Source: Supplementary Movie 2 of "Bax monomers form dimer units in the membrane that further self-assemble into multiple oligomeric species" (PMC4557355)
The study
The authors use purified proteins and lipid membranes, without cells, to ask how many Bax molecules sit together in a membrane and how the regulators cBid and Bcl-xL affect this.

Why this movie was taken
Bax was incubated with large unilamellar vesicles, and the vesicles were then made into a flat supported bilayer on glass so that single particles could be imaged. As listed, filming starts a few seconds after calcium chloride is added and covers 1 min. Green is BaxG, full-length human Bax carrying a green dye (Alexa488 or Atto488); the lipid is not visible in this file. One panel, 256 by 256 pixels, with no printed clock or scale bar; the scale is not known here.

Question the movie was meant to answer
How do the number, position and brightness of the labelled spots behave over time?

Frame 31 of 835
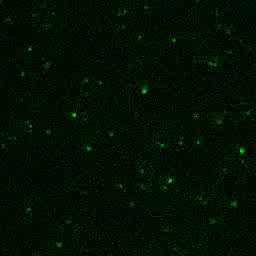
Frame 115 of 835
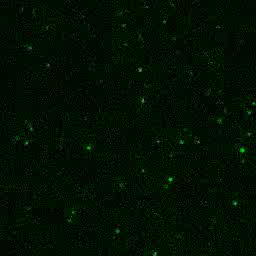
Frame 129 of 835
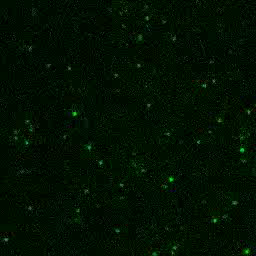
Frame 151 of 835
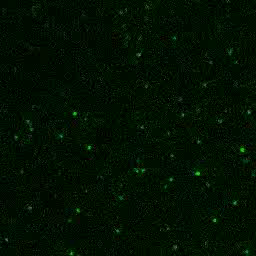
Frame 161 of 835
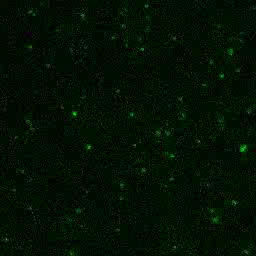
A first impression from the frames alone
A Bax site relights after hundreds of dark frames. Seen: a rather broad, moderate signal sits here in many sampled frames from 31 to 358, is not evident in those from 382 to 692, and at 715 a bright compact signal stands within a pixel or two of the old place. If the file lasts 1 min, the gap is over 20 s, far longer than the few-frame cycles at other sites. Inference: a very long dark state, or new Bax or a vesicle docking where Bax or a membrane defect already lies. The second would mean the membrane keeps preferred Bax sites. The notes record a late event near this edge but not its match to the early site.

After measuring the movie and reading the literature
The returning Bax spot is a neighbouring spot
A Bax spot that seemed to light up again after about 24 dark seconds is really a different, smaller and briefer spot about 0.2 micrometres away; stage drift early in the film made the two look aligned.

Untested first: the lipid channel could not be registered to the Bax channel, and no second dye or pulsed light exists, so what the late emitter was cannot be told. What can be tested is whether it sits at the old place. It does not.

The claim was that one Bax site near the right edge relights after hundreds of dark frames. A steady spot is lit from frame 31 to 367 and vanishes in one step, as bleaching Bax particles can. The gap, about 24 s, is dark: signal at either position matches random positions. A compact spot then lights in 8 of 9 kept frames from 701 to 717.

The late spot is 2.24 px from the early one (95% range 2.02-2.46). All 8 late frames lie 1.53-2.70 px from the early mean, while all 34 early frames lie within 0.55 px. The field is still from about frame 351, and five other spots hold position across the gap to 0.25-0.75 px. Nor was the late emitter a visible part of the early one: a two-component fit finds no signal at its place between frames 201 and 367. The reader's own refutation test is met.

The match was an illusion of drift. The field moved nearly 2 px early on, and in raw pixels the late spot lies where the early one stood at frames 31-61.

A neighbour at this spacing is ordinary. Of 81 tracks starting after frame 370, 4 lie 1-2.3 px from a site ended over 300 frames before, against 2.3 by chance (P = 0.21). The numbers are small, so a weak preference is not excluded.

The analysis does find returns: 22 of 239 tracks come back within 0.75 px after more than 100 frames, against 0.7 by chance. Nineteen of the 22 keep faint signal in the gap; they look like dim lasting emitters crossing threshold. One seems truly dark and was not pursued. Movie 3 also has same-place returns. Dye blinking could cause them (inference).

Against my reading: the early spot is broader and brighter than 90% of 37 spots, so it may have been a vesicle or patch, and its one-step loss could be a vesicle leaving instead of bleaching. A patch 0.2 um wide could hold both emitters; I give that about 4-5%.

Conclusion, for this one event only: two different emitters, 93% likely. The paper describes immobile, bleaching spots and no relighting; no new biology is needed.

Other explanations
1. Same dye or complex after a 24 s dark state: about 3%; against, the offset. An extended complex whose other end relit is disfavoured by the two-component fit. 2. Second Bax in one membrane patch or vesicle remnant: about 5% (this is a subset of different emitters). For: 0.2 um is about one 200 nm vesicle, and the early spot is broad and bright (sigma 1.71, volume 1523; the 90th percentiles of 37 spots are 1.67 and 1346), so it may have been a vesicle or patch. Against: shell counts show no significant excess (P 0.21-0.38, small numbers), and no lipid spot is seen (weak test). 3. Uncorrected drift: rejected by fiducials. 4. Codec ghost or camera-fixed pixel: unlikely; 8 of 9 frames, ordinary width (late-era median sigma 1.23, 10-90% 1.11-1.35). 5. A spot fluctuating about threshold: explains most other returns (19 of 22 keep faint signal in the gap) but not this dark site.

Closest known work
Nearest: PMC4557355 (opened), the same movie; immobile Bax particles with stepwise loss, as for the early spot; no relighting. PMC7536177 (passages opened): single fluorophores blink over several seconds and are counted more than once; same general problem for same-place returns, different dyes. PMC5979344 (passages opened): Alexa Fluor 488 blinks repeatedly (9 +/- 2 events per 15,000 frames) in a special reducing buffer; same dye family, different buffer, no gap length matched. PMC8348223 (passages opened): stationary and mobile Bax and tBid particles on supported bilayers, accidental co-localisation treated explicitly; no return to sites in the passages read. PMC8336786 (passages opened): step-bleaching counting; nothing on returns in those passages. Left as new: nothing.

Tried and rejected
A check failed on an index error; rerun as a check. Green-to-red registration gave weak, inconsistent peaks, so lipid overlap is not used as evidence. Tight same-place returns elsewhere (22 of 239 tracks within 0.75 px after >100 frames against 0.7 by chance) looked like support for preferred sites, but 19 of 22 keep faint signal above the null. Of the 3 others, two also have signal above the null median but wide nulls, and one (x 46, y 26, frames 115 to 605) is dark throughout and returns 0.69 px away: one real dark return elsewhere, which I did not follow up. The 22 include repeat counts of one place. The two-component test for a composite early spot was negative. Could not be run: odd frames, second-dye addition, pulsed light, registered lipid channel.

